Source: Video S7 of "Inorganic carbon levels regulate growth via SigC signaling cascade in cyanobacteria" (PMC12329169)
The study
The authors work with a strain lacking the small ω subunit of RNA polymerase (ΔrpoZ) and with lines derived from it, and compare their growth, gene expression and photosynthesis with those of the control strain GT-T in ambient air and in air enriched with 3% CO2.

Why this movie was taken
It is one of a set following living cells of each strain under each gas condition. This one is ΔrpoZ-S1, which lacks ω and carries a point mutation in the gene ssr1600 (L24S in the protein), in ambient air. Cells were grown for one day in ambient air, diluted, and imaged in a chamber at 32 °C under constant light (40 μmol photons m-2 s-1). Wide-field microscope with a colour camera; no fluorescent marker is described. Single panel, one frame every 2 min for 14 h; clock is HH:MM. Scale bar 5 µm. The frames carry no strain label; the identification rests on the file's caption.

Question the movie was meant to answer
How do individual cells of this strain behave over 14 h in ambient air, as regards growth, division and cell integrity?

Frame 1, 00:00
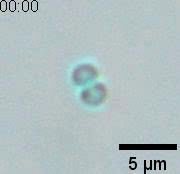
This is a pair of *Synechocystis* cells, spherical cyanobacteria that grow by photosynthesis and divide by pinching in two, each division plane perpendicular to the last (PMC5310064). In this species, pigment-bearing thylakoids lie mainly around the cell periphery, while DNA and carboxysomes lie more centrally. In ambient air, cells pump in bicarbonate and raise CO2 around Rubisco inside the carboxysomes, so growth depends on matching carbon uptake to light capture. RNA polymerase helps set that balance through its choice of genes. In earlier work, Synechocystis without ω kept a normal polymerase core but loaded less of the primary σ factor SigA and expressed carbon-concentrating and carbon-fixing genes less, yet grew as well as its control in ambient air (PMC3985657). This strain also carries L24S in Ssr1600, annotated as an anti-σ-factor antagonist, so the mutation might shift σ-factor use. The movie asks whether such cells grow, divide and stay intact at air-level CO2.

The two cells, each roughly 2 µm across, are probably sisters from a recent or nearly finished division: they sit closely apposed with a deep cleft between them, though one frame cannot show whether the septum is closed. Both have continuous outlines and dark peripheries, consistent with intact cells retaining their thylakoids, although refraction at the cell edge adds to that contrast. The lower cell's indentation facing its sister could be an early new constriction or an optical effect. Growth cannot yet be judged.

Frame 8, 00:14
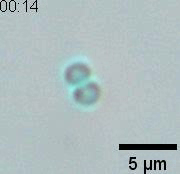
The two cells stay intact and show no convincing growth or division over these 14 min, which says little about whether they are growing. Healthy *Synechocystis* typically takes many hours to double, so even a growing cell would widen by only about 1% here, too little to resolve. Both cells keep continuous outlines and dark peripheries, with no sign of lysis or bleaching.

The sisters shift by roughly half a micrometre as one unit, keeping their spacing and orientation, so they are probably still held together by shared wall or surface material. This is probably drift of the stage or medium rather than pilus-driven twitching: the glucose-tolerant host used in earlier ω work and its ω-less derivative were both non-motile, despite raised pilus gene expression in the latter (PMC3985657).

The lower cell's indentation facing its sister persists throughout, so it is not momentary flicker. It does not deepen, however, so an early constriction and a steady optical effect both remain possible.

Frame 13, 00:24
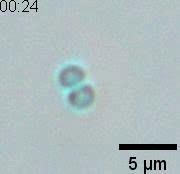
Both cells remain intact without resolvable growth or a new division, as expected for an interval this short compared with the cell cycle. Their diameters and the cleft between them change by no more than the measurement error, and their pigmented peripheries show no fading or rupture. The strain has therefore not suffered rapid lysis in ambient air, but its growth rate is still unknown.

The pair moves about another half micrometre, in small, similar steps of roughly 0.05 µm per minute without turning. Slow, even travel by a probably non-motile strain again fits passive drift; in the companion movie of this strain in 3% CO2, a single cell and a separate pair shift together in the same way. Because the sisters keep their spacing, the movement does not test how firmly they are attached.

The lower cell's indentation still does not deepen. The upper cell's dark rim looks slightly more complete toward its sister, but a small focus change could do that, so it is not evidence of septum closure.

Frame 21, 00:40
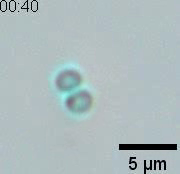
The two sisters stay intact, and the faces they turn toward each other now look better defined, while neither shows measurable growth. The lower cell's indentation becomes shallower over the later part of the interval, and by 00:40 its dark rim runs almost unbroken along the side facing its sister. A division furrow should deepen, so this weakens the earlier suggestion of a new constriction.

The upper cell's facing rim also looks more complete. The sisters could be finishing their new poles and rounding up after septation, with wall and peripheral thylakoids filling in along the division plane. A slight focus shift would sharpen both rims equally well, and their centres remain about 2 µm apart, so there is no sign of separation.

Pigmentation persists without visible loss, and the pair keeps moving as a unit by a further half micrometre or less, again consistent with drift.

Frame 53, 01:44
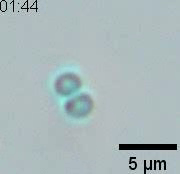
Both sisters stay intact and are probably enlarging, at similar rates. Each gains about 0.1 µm in length and up to 0.1 µm in width, and their combined outline covers about 8% more area than at 00:40. Early focus settling could contribute, but the area climbs gradually rather than in a step, and the sisters' centres ease apart from about 1.9 to 2.0 µm. If all of it is growth, the projected area would double in roughly 9 to 10 h, although so short a record makes that rate tentative.

The lower cell's facing side is again slightly concave, so the smoothing noted at 00:40 did not last. It tapers toward one end, where a dense patch persists. The patch is most contrasted at wavelengths that photosynthetic pigments absorb least, so it is mainly refraction, perhaps from that end's curvature or a storage granule, rather than closely packed thylakoids. An elongated cell with a side notch would fit early preparation for a division perpendicular to the last one, yet no matching furrow appears on the opposite side.

Neither cell has visibly lost pigment.

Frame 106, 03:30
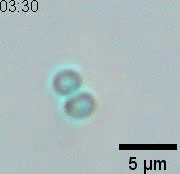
Both sisters are now clearly growing, so this ω-less strain can turn light and air-level CO2 into new cell material. Between 01:44 and 03:30 the upper cell widens and becomes rounder, while the lower lengthens from about 2.5 to 2.7 µm and also broadens. Their centres move about 0.2 µm farther apart. That spacing depends less on edge blur than diameter does, and it fits two swelling cells that remain in contact pushing each other outward. The enlargement is gradual and supports the growth suspected at 01:44: the pair's projected area rises by about 17%, which would double it in roughly 7 to 8 h.

The absorption of pigment-absorbed light, summed over the cells, rises too, so pigment synthesis is roughly keeping pace with the enlargement. The lower cell stays elongated, with its dense end patch and shallow notch, but no opposing furrow has formed. Neither cell has visibly started a new division.

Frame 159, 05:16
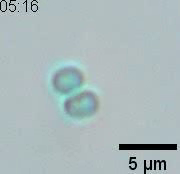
Both sisters keep growing, and most of the growth now runs parallel to the cleft between them, the direction expected if each is preparing to divide perpendicular to the last division. The lower cell lengthens gradually from about 2.7 to 2.9 µm. The upper cell, nearly round at 03:30, becomes a short oval about 2.7 µm long, so it appears to be following its sister with a delay. Their centres stay about 2.3 to 2.4 µm apart, so they push each other outward little this time.

The lower cell's notch persists and is somewhat clearer by 05:16, with a faint dark streak running inward. This could be early one-sided constriction, but the outer side has no matching furrow and septation is not established. Its dense end patch softens after 03:48, as expected if that end rounds out and refracts less, or if focus shifts slightly.

Both cells remain intact and pigmented, so steady growth in ambient air continues without visible damage.

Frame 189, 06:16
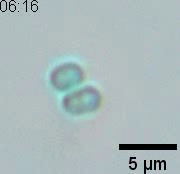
The lower sister now looks closer to dividing across its long axis, at right angles to the previous division plane. It lengthens gradually from about 2.9 to 3.2 µm with little gain in width. Its outer side, rounded at 05:16, has flattened by 06:16 opposite the notch, and a faint darker band separates two brighter regions inside. Together these would fit early two-sided constriction, probably with FtsZ-guided wall synthesis drawing the envelope and peripheral thylakoids inward. The band's contrast varies with focus, however, and the outer side is barely indented, so a septum is not established.

The upper sister follows, lengthening from about 2.7 to 2.9 µm as a smooth oval with no furrow. The sisters' centres stay about 2.4 µm apart, so growth remains mostly parallel to the cleft. The lower cell's dense end patch persists. Both cells remain intact and pigmented.

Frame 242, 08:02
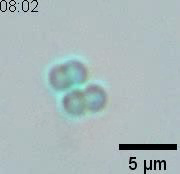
Both sisters are now dividing across their long axes, at right angles to the previous division, so cells without ω can take growth in ambient air through to constriction. In the lower cell, an outer furrow joins the older notch by about 07:08. Both deepen until, at 08:02, two rounded lobes meet at a narrow waist crossed by a dark band. This confirms the two-sided constriction suspected at 06:16. FtsZ-guided wall synthesis is probably drawing in the envelope and peripheral thylakoids, but whether the septum has closed cannot be resolved.

The upper cell follows roughly 1.5 h behind: a faint dark band appears from about 07:08, and its outer side is clearly notched by 08:02. The lower cell lengthens from about 3.2 to 3.7 µm and the upper from about 2.9 to 3.3 µm, so growth continues during constriction. All four lobes remain intact and pigmented, forming an emerging tetrad in one plane.

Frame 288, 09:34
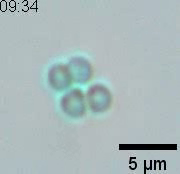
The lower cell has very probably completed division, and its daughters are now pulling apart, so growth in ambient air has carried a cell without ω through most or all of a cycle in about 9 h. Between 08:32 and about 09:10 the dark waist gives way to a bright gap lined by a separate rim on each daughter. Their centres, about 1.8 µm apart at 08:02, reach about 2.2 µm by 09:34. The septal wall has probably split, with peripheral thylakoids lining both new poles, though optics cannot prove cytoplasmic closure. The flattened facing sides resemble the original pair's geometry, suggesting that concavity belonged to a young pole.

The upper cell still follows by 1 to 1.5 h: its lobes' centres move from about 1.5 to 1.8 µm apart, without a clear gap. Pigment absorption at the boundary between them rises well above that of either lobe, so the lobes probably overlap along the line of sight, the outer one tilting above or below its sister. That would also explain why the outer lobe looks paler, as its outline remains intact and its pigment absorption is not lost. All four members of the tetrad stay clustered and unlysed.

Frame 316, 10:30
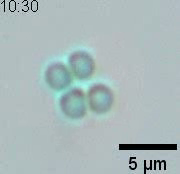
The upper cell has now very probably finished dividing too, so both original cells have gone through division in ambient air within about 10.5 h. Its daughters remain partly overlapped until 10:22; then, within a single 2-min interval, the outer one swings away from its sister and gains a sharp, dark rim, with a narrow cleft between them. Their centres, about 1.8 µm apart at 09:34, creep to about 2.0 µm, jump to 2.1 µm at this step and then hold. The abrupt step suggests that the last shared wall gave way and the tilted daughter swung into the plane of its neighbours. The lower pair's focus barely changes, so a refocus of the whole field is unlikely. The rim's return supports the earlier view that this daughter's paleness came from its position, not pigment loss.

The lower daughters stay about 2.2 to 2.3 µm apart and are already enlarging, without new furrows. All four cells remain clustered, intact and pigmented, probably held by residual wall or surface material.

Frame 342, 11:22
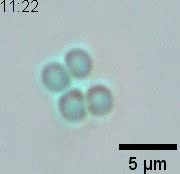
All four daughters are growing without a pause after division, so losing ω does not visibly stall these cells on entering the next cycle in ambient air. The cluster's projected area rises by about 7% in this interval, after climbing steadily through the separations themselves. The inner lower daughter gains most, lengthening from about 2.6 to 2.8 µm, while the outer upper one, last to swing free, gains almost nothing measurable. Sister centres stay about 2.2 to 2.3 µm apart. Growth mostly perpendicular to the newest separation axis would suit a return to the earlier division plane, but no cell shows a furrow.

The two sister pairs hinge apart: their outer cells move about 0.4 µm farther from each other, mostly between 10:38 and 10:56, while the inner cells part by only about 0.2 µm. The upper pair turns by roughly 5°. Elongating cells probably push the pairs apart around residual wall or surface material joining the inner cells, although relaxation after the upper pair's recent separation could also contribute. All four stay pigmented and unlysed.

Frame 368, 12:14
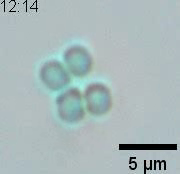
All four daughters keep growing, so the second cycle is under way in ambient air, with the inner lower daughter remaining the largest. It lengthens from about 2.8 to 3.0 µm and its outer sister from about 2.6 to 2.8 µm, while the upper two gain about 0.1 µm, close to the measurement error. The lower pair separated more than an hour earlier, which may give it a head start. Growth still runs mainly along the newest clefts, and no cell has paired furrows.

The inner lower daughter's side facing the upper pair becomes more angular, with a dark patch at each corner, and its side away from its sister begins to dip just beyond one corner. The patches absorb pigment-absorbed light no more than the rest of the rim, so they are mostly refraction at a sharply curved envelope flattened against its neighbour rather than concentrated thylakoids. That face predates the latest division, so a young pole alone cannot explain concavity, as suggested at 09:34.

Hinging has nearly stopped: the outer cells stay about 3.7 µm apart. All four remain clustered, pigmented and unlysed.

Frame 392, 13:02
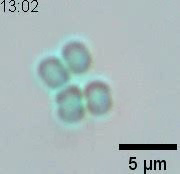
The four daughters keep growing in ambient air, and the inner lower one may be starting its next constriction, at right angles to the latest division. It lengthens gradually from about 3.0 to 3.2 µm, and a shallow notch on its side away from its sister becomes clearer by 13:02, with a dark patch at one edge. Its parent showed the first hints of two-sided constriction at a similar length. FtsZ-guided wall synthesis may be starting again here, but the side facing its sister is blurred by the bright cleft, so a matching furrow is not established.

The outer lower daughter reaches about 3.0 µm, while the upper two gain roughly 0.1 µm and become more oval, without furrows. The lower pair thus still leads.

The two pairs now spread at both ends: outer and inner cells each move about 0.2 µm farther apart. Elongation toward the other pair probably pushes them, with less hinging than before. All four remain pigmented and unlysed.

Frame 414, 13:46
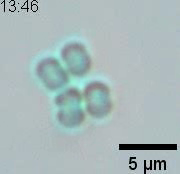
The inner lower daughter is now constricting from both sides, so a second round of division is under way in ambient air about 4.5 h after its birth. Its outer notch deepens until about 13:20, when the side facing its sister is also drawn in, supporting the furrow suspected at 13:02; it keeps lengthening, from about 3.2 to 3.4 µm. It furrows at about the projected area its parent had, 7 µm². FtsZ-guided wall synthesis is probably narrowing the waist. The waist looks bright, but absorption of pigment-absorbed light continues across it unbroken, so the brightness is refraction and no gap separates the lobes; they probably still share cytoplasm. This plane is perpendicular to the last, matching the alternation known for *Synechocystis*.

The outer lower daughter reaches about 3.1 µm, and from about 13:36 its sides show faint indentations, perhaps its own early furrow. The upper two gain about 0.2 µm without furrows, so the lower pair keeps its lead. Outlines and pigment persist in all four cells, with no lysis.

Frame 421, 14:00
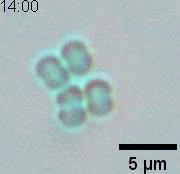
The inner lower daughter remains constricted from both sides, without a resolvable further narrowing in these 14 min. The lobe farther from the upper pair keeps a flat, dark edge facing the waist, perhaps the beginning of a new pole, but pigment absorption still runs across the waist and septum closure is not established. The final frame's sharper contrast exaggerates the division between the lobes.

The outer lower daughter's faint side indentations persist, favouring an early furrow. The upper two show no furrow and no resolvable growth of their own, as expected over 14 min.

Over 14 h in ambient air, this ω-less, L24S strain has taken two cells to four and begun another round of division without visible lysis or bleaching. The cells' combined projected area rises about 3.7-fold, nearly two doublings, at a fairly steady 7 h per doubling, and absorption per area hardly falls, so pigment has been made almost as fast as the cells grew. Growth and division clearly remain possible, but two founders cannot give a reliable population rate, and the contribution of L24S cannot be judged from this strain alone.

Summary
*Synechocystis* grows in ambient air by pumping in bicarbonate, fixing the resulting CO2 in carboxysomes with energy from its thylakoids, and dividing by FtsZ-guided constriction. RNA polymerase, here lacking ω, transcribes the genes behind all this; these molecular steps are known from other work, not seen here. Two apposed cells, probably recent sisters, enlarge gradually, tentatively by 01:44 and clearly by 03:30. They then elongate along their shared cleft. The lower cell is furrowed from both sides by about 07:08 and has a narrow waist at 08:02; by about 09:10 a gap separates its daughters. The upper cell follows with its outer lobe tilted over its sister, and its daughters swing apart between 10:22 and 10:24. All four daughters keep growing without a pause, elongating along the latest clefts. The inner lower daughter shows a possible furrow at 13:02, constricts from both sides from about 13:20 and is still constricted at 14:00; its outer sister shows faint indentations. Growth mostly spreads the sister pairs apart without breaking up the cluster.

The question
Cells of this strain grow, divide and stay intact over 14 h in ambient air. Combined projected area rises about 3.7-fold, doubling roughly every 7 h from start to end, while pigment absorption per area hardly falls. First-round division runs from about 07:08 to 10:24, and second-round constriction from about 13:02. Every cell keeps its outline, with no visible lysis or bleaching. Published ω-less Synechocystis also grew as well as its control in ambient air (PMC3985657), and in the companion ambient-air movies GT-T and ΔrpoZ cells likewise reach four without visible lysis. The movie answers clearly for these two founders and their daughters, but only partly for the strain: two probable sisters give no population rate or death frequency, and wide-field images cannot prove septum closure. It does not show whether L24S improves growth over ΔrpoZ or matches GT-T; each companion movie also follows only a few cells, at different focus and contrast, so that needs growth curves.

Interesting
First, the daughters reach furrowing sooner than their parent did: about 7 h of imaging for the lower founder, about 4.5 h from separation for its daughter. Growth rate explains little of this, since it was only somewhat slower in the first two hours. Daughters began larger, and both cells furrowed near 7 µm² of projected area. That looks like a size threshold, but lineage data for this species favour a constant added volume instead (PMC5310064), and the founder's birth was not seen. Confidence is low; tracking many cells from birth would test it.

Second, the lower lineage keeps its lead in both rounds, by about 1.5 h in the first, although sister generation times are strongly correlated in this species (PMC5310064). Unequal size at birth or the upper cell's tilt, which hides its furrow, could contribute. The order is clear, the cause a guess; birth sizes and labelled carboxysomes could separate them.

Third, a dark band crosses the waist at 08:02, whereas the waist at 14:00 is bright. Pigment absorption continues across both, so this contrast comes mostly from refraction and says little about where thylakoids lie. Confocal chlorophyll autofluorescence with labelled FtsZ would show how thylakoids are partitioned at the septum.

